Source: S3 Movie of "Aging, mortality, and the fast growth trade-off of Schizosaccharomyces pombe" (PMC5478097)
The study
The authors grow Schizosaccharomyces pombe in microfluidic devices with a constant supply of fresh medium, follow single-cell lineages over many generations by time-lapse microscopy, and measure growth, division, death and protein aggregation.

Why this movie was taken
Most of the study uses narrow channels holding few cells. This movie uses another PDMS device with wider observation channels that hold more cells, so related and unrelated cells can be watched side by side. The strain is HN0045, expressing Hsp104-GFP (marker of protein aggregates) from its native locus and constitutive mCherry, in rich YE medium at 32°C. There is one greyscale panel showing one channel; which fluorescence channel is displayed is not stated. A yellow outline at the beginning marks a cell whose descendants the authors wanted to follow. There is no printed clock or scale bar, and the frame interval is not given for this movie (3 or 5 min in the paper's main experiments).

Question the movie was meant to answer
How do the descendants of the marked cell behave over time, compared with each other and with surrounding cells?

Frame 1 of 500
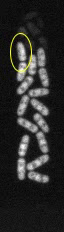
Fission yeast cells are rods that lengthen at their tips at nearly constant width, then build a septum across the middle and split into two similar daughters, each inheriting one old pole and one new pole. Hsp104, a disaggregase, binds misfolded protein, so in other work Hsp104-GFP foci mark aggregates that can pass unequally to daughters. Steady fresh medium keeps nutrients from limiting growth, so the experiment can ask whether one cell's descendants share a fate, in growth, division or death, that sets them apart from neighbours under the same conditions.

About fifteen intact cells now line the wide channel, mostly short to mid-length rods, as expected of an unsynchronised, proliferating population. Their signal fills the cell body, with darker pockets that are probably vacuoles or other organelles excluding the protein. This suggests the mCherry channel, in which case aggregates cannot be scored here; I see no distinct compact focus either way. The marked cell looks healthy, as bright as the others, and lies end to end with a neighbour that may be its sister. Just beyond it are several very faint rods, probably dead cells that have lost their cytoplasmic protein, though a single frame cannot exclude weak expression or poor focus.

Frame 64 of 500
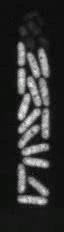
The marked cell completes a normal cycle. It lengthens at nearly constant width until about frame 33, then divides, and by frame 43 two similar daughters lie end to end in its place. The neighbour beside it does the same in the same window, strengthening the guess that the two are sisters still nearly in step. By frame 64 all four descendants of this pair have grown markedly, with no slow or dim member. Other cells divide at different times, some before frame 33, so the population remains asynchronous.

Despite these divisions the channel still holds about fifteen bright cells. Growth probably pushes cells away from the faint group toward the open end, where medium flow carries the excess away, while the marked lineage stays near the inner end. The faint rods show no clear growth or division, supporting death over weak expression. No bright cell visibly dies, so the lineage so far shows no disadvantage; aggregates remain unscorable here.

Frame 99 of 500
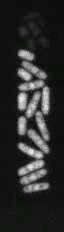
The marked lineage is starting to fall behind. I take its two daughters to be the end-to-end pair beside the faint group. One divides by frame 76 and the other by frame 81, after several neighbours have already divided by frame 70. The four granddaughters then elongate only slightly and are still short, blunt rods at frame 99. Daughters of adjacent cells born at about the same time have grown into long rods, so a recent birth alone cannot explain the difference, and medium reaching everyone makes a general shortage unlikely.

All four cousins slow together across two separate divisions, which suggests an inherited state, possibly damage or a heritable physiological change. Their position at the inner end remains an alternative, though unrelated cells close by grow well. They stay bright, so growth is slowing without visible death; aggregates still cannot be judged. Cells leaving at the open end support the washout idea.

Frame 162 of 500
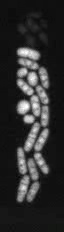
The marked lineage now shows a shared defect in cell-cycle timing, cell separation and shape. Its four short, wide cells, born around frames 76–81, septate late, at about 126, 136 and 150, while the innermost is still undivided at 162. Slender neighbours have meanwhile divided, regrown and in several cases divided again. The affected halves also stay joined at the septum for 10 frames or more, against one to three in the neighbours, so dissolving the septum is probably slowed too.

Division does not restore normal form. Two mothers give unequal daughters: one a swelling sphere, already round by 140, with a small sister, the other a larger egg-shaped cell with a small rounded sister. Normal rods confine wall growth to their tips, so polarity or wall mechanics have probably failed. The lineage is also brighter, perhaps because slow growth dilutes stable mCherry less, or simply because the cells are thicker.

One cousin drifted toward the open end yet stayed stout and slow; its halves were still joined at 151 and left together at 152. This weakens the position explanation and favours an inherited state. No cell visibly dies, and the cause, aggregates included, remains unseen.

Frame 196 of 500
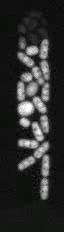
The marked lineage suffers its first visible death. Its innermost cell finally forms a septum by frame 164, over 80 frames after its own birth and about twice the earlier cycle of this family, but its two stout halves stay joined until about 178, so separation is slow here as well. The daughter next to the faint group is still bright at 188, loses much of its signal by 189 and fades further by 196. So abrupt a drop suggests membrane failure and leakage of cytoplasmic protein, which supports reading the faint rods as dead cells. Its sister stays bright but barely grows.

The cousins are failing in different ways. The largest sphere keeps swelling, by about a third in projected area, and remains very bright, while its small sister hardly enlarges. The egg-shaped cell keeps its form, enlarges slightly and dims by about 186 to the level of ordinary rods, then holds there, perhaps through dilution or a lower rate of synthesis; its own small rounded sister barely changes. Slender rods touching these cells elongate and divide normally by 190, so neither local medium nor a spreading toxic effect easily explains the decline. A shared inherited defect with variable outcomes fits better.

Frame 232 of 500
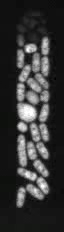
The marked lineage is now almost entirely arrested: none of its five intact cells visibly divides between frames 196 and 232. The block takes different forms. The largest sphere gains nearly half again in projected area without septating, so growth and division have come apart; by 226–232 it bulges into a blunt oval, probably because wall and neighbours confine it or its growth is misdirected. Its small sister and the stout cell beside the faint group barely enlarge, while the small rounded cell is pushed to the opposite wall without regaining rod shape.

Two of these cells change inside. The stout cell shows clear dark pockets by 226–232, and the small rounded cell has become patchy as well. Enlarged vacuoles that exclude mCherry are the likely cause, probably a sign of worsening physiology. The egg-shaped cell stays dim and even but holds its volume and signal, which makes progressive leakage toward death less likely. No further death is visible, so arrest can last well before lysis, if lysis follows.

Slender rods around these cells lengthen and divide by 222–232, including those nearest the faint group. This further weakens position and local medium as causes. What transmits the defect remains unseen.

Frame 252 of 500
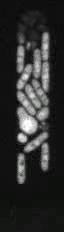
Arrest in the marked lineage now ends in death for two more cells, the two that had turned patchy inside. The small rounded cell against the opposite wall is intact at frame 232, breaks up at 233 and is a dim, patchy remnant by 235, while its egg-shaped sister survives. The stout cell beside the faint group is still bright at 238 but has collapsed to shrunken fragments by 239–240, so both daughters of the innermost mother are now dead, about 50 frames apart. Losing most signal within one or a few frames again suggests membrane rupture and leakage. The leftover bright specks are probably retained cytoplasm and cannot be read as Hsp104 aggregates.

Three members survive. The largest sphere pushes a blunt extension along the wall and is clearly pear-shaped by 245–252, still gaining volume, so wall growth continues, either partly repolarised or simply squeezed into free space; it does not divide. Its small sister and the egg-shaped cell barely change.

Slender rods touching the dying cells keep elongating, and one farther out divides by 234, arguing against toxicity spreading from lysed cells. Abrupt losses at the open end, where cells vanish whole, are washout.

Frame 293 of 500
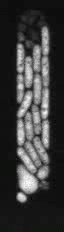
The inner rods double while what remains of the marked lineage stays blocked. The eight slender rods between the faint group and the arrested cells each divide once, most between frames 259 and 266 and the rest by 273, then regrow as sixteen rods to near division length by 293. Their close timing probably reflects recent common ancestry.

Through this full cycle none of the three survivors divides or dies. The pear-shaped cell gains only about a tenth in projected area by 270 and then stops enlarging, so its growth is now failing as well as its division; its small sister and the egg-shaped cell keep their size and form. Tip growth of the rods pushes them passively outward. By 286 the last rods beyond them, a pair born by 273, have left, so the survivors are now the outermost cells. Exposure to the medium has not rescued them, further weakening position as the cause.

The ruptured cell beside the faint group fades by 273 into a dim ghost like its neighbours, strong support for reading those as dead cells.

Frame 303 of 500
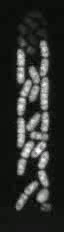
The rods start another division round while the marked lineage loses two members from view, not to visible death. The innermost rods begin separating by frame 296, more follow by 298–303, and a few are still long. That is roughly 35 frames after their previous round, so these cells remain fast and loosely synchronised.

The pear-shaped cell and its small sister are intact and bright at 298 but gone at 299, leaving no ghost, so they were carried out of the channel with their arrest unbroken. Their later fate is unknown. The rods then lie loosely, with gaps, and some have left too. The swollen cell had probably been wedging the outlet and holding the pack together, though a flow disturbance could have done both.

Only the egg-shaped cell survives in view, still beside the remnant of its dead sister: it has outlived that sister by about 70 frames, so cells sharing one birth can differ widely in when they fail. It still neither divides nor elongates while adjoining rods divide, so arrest persists even with more free space, which argues against crowding as what maintains it.

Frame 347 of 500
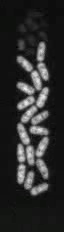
The marked lineage now leaves view with its arrest unbroken. The egg-shaped cell stays intact through frame 326 without elongating or dividing, while rods pressed against it lengthen. At 327 it and its sister's remnant are gone together, leaving no ghost, so washout is more likely than death. It had not divided since its birth around frame 151, while nearby rods went through about four division rounds. Apart from the pair that drifted out early, every branch has therefore ended in death or in loss while arrested.

The remaining rods show no such defect. They lengthen from 303 to about 328, and most divide between 329 and 341, again some 35–40 frames after the last round. One pair still joined across its septum at 340 has separated and swung apart by 347. Excess cells leave at the open end. Rods touching the faint group cycle normally too, so the inner end itself is not harmful. Most rods have one diffuse bright patch near mid-cell, probably the nucleus, where vacuoles do not exclude mCherry, rather than an aggregate.

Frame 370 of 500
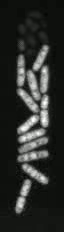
The remaining rods are in the growth phase of another normal cycle. From 347 to 366 they lengthen steadily at nearly constant width, as expected of tip growth, with no clear division. By 370 two have split into short end-to-end daughters, one against the wall mid-channel and one at the open end. That is only about 30 frames after the last round, so these are probably the early members of a loosely synchronised wave; the others are long and likely close to dividing.

Cell number nevertheless falls from about 18 to 14. Outermost rods disappear whole, without ghosts, so washout outpaced division here. The departed marked lineage is no longer needed for such losses, so its swollen cells were not the only control on retention.

Rods beside the faint group lengthen as well as the rest, and no cell swells or dims. With no arrested cells left, nothing suggests that the defect spread to neighbours or persists in the channel. The faint cells remain inert.

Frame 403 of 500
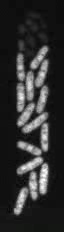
The remaining rods complete the expected division wave and enter the next growth phase, so the population still proliferates normally. Three outer rods have divided by frame 375, four more in the inner half have split by 381, and the long rod along the wall beside the faint group follows by 383. This is roughly 30–45 frames after the previous round near 340, and the spread of over ten frames shows that synchrony is loose, as expected of related cells whose cycles vary in length. Each daughter pair then elongates at nearly constant width through 403, with no further clear division.

Of two long rods left in the outer pack at 381, one divides at 382 and the other stays undivided until 386; this whole group is gone by 387. The late rod kept its rod shape and signal, so it was probably just slow in its cycle rather than arrested, though washout hides the outcome. Losses remain whole-cell: the wave lifts the pack to about 19 cells, and washout brings it back to near 14.

No cell swells or dims visibly. The innermost rods divide too, so neighbouring ghosts still have no detectable effect.

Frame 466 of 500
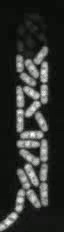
The rods run through two more complete cycles, so growth and division remain tightly coupled long after the marked lineage has gone. Rods in the middle and outer pack are septating or separating by frame 413, and the innermost have followed by 424. All then lengthen at nearly constant width until about 445. The outer half divides again by 455, while the inner rods stay long until they divide by 466.

Each round comes about 40 frames after the last, and the outer cells lead both times, as they did near 375. This lead probably reflects subfamilies keeping their inherited phase, though position could contribute. Rods touching the ghosts divide too, and none swells, dims or arrests, so this population shows no visible ageing-like decline.

The pack rises from 14 to about 20 cells after each wave, falling between them as outer cells leave. At 466 the outermost rods bend sideways at the open end, probably as flow drags them, supporting washout.

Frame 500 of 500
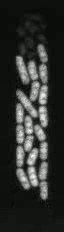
The rods finish the movie with one more normal cycle. They lengthen at nearly constant width from 466 to 483, while washout of outer cells cuts the pack from just over 20 to about 15. The two rods lying across the channel show mid-cell clefts by 489, and most others have split by 494–500, restoring about 20 cells. The interval is roughly 30–35 frames, slightly shorter than the last rounds. The early dividers lay mid-pack at 466 and were pushed outward, which fits inherited phase, though position is not excluded. The rod touching the ghosts divides by 494; two long inner rods are undivided at 500, probably just late.

Over the whole movie, one family slowed, lost rod shape and ended in death or in washout without visible recovery, whereas its neighbours kept cycling in the same medium. That favours a defect inherited within the lineage over local conditions or a spreading toxin. One lineage in one unidentified channel cannot reveal its cause, or whether aggregates contribute.

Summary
Fission yeast rods grow at their tips, septate at mid-cell and pass their contents to two daughters; growth pushes excess cells into the flowing medium. The marked cell initially did this normally, dividing near frame 36, and its daughters divided by 76–81. Its four granddaughters then slowed together. They stayed short and wide, septated late (frames 126–164), were slow to separate, and gave mostly stout, rounded or swollen cells. One branch drifted outward and left at 152 as a still-joined pair. Of the rest, three cells abruptly lost fluorescence (188–190, 233–235 and 238–240), probably by membrane rupture. The last three remained arrested: a swelling cell and its small sister left at 299, and an egg-shaped cell at 327. Washout is likely because no ghosts remained. Meanwhile slender neighbours divided about every 30–40 frames until frame 500, their loose synchrony probably reflecting shared ancestry. The same strain cycles in about 2 h in the paper's S4 movie, so a frame here is probably about 3 min. The faint inner cells stayed inert, as expected of dead cells.

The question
The movie answers the question clearly for behaviour but not for cause. The marked cell's descendants decline as a family after two apparently normal divisions: they slow (frame 99), lose rod shape (by 140–162), arrest (196–232), then die (189, 233, 239) or leave while arrested (299, 327). Relatives differ in form and time of death, but no followed branch visibly recovers. Surrounding rods keep growing and dividing, even when touching affected cells (259–293), so an inherited defect fits better than local medium or spreading toxicity. Other work agrees that failure is often shared: two thirds of the last sisters of dying fission yeast cells never divided again [PMC5332158]. Washout hides some fates, and this is one lineage. The channel displayed is probably mCherry, so an aggregate contribution cannot be tested here. In the S4 movie, similar bright, rounded, arrested groups in the same strain do carry many Hsp104-GFP foci, but the authors argue elsewhere that aggregates alone do not trigger death [PMC5597794].

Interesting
1. The defect appears in all four granddaughters after normal-looking divisions. This could reflect dilution of an essential product after genetic damage, or an inherited harmful state. I am fairly sure of the delay, unsure of the cause. Recovering and sequencing such cells, with DNA-damage and Hsp104 reporters, would separate these.

2. One cell swells into a sphere and then a pear without dividing (frames 140–298), and its family's septa stay joined for 10 frames or more instead of one to three, so growth continues for a time while polarity, separation and then division fail. I am confident of this uncoupling; the pear shape may be passive squeezing. Imaging actin, Cdc42 activity, the septum and nuclei would locate the block.

3. Sisters die at very different times. The innermost mother's daughters rupture about 50 frames apart, and the egg-shaped cell is still intact over 90 frames after its small sister breaks up. A shared state may set death risk while chance or unequal inheritance sets timing. The timing is clear, but these are two pairs. Many sister pairs, with old poles and aggregates tracked and a membrane-integrity dye, would test this.

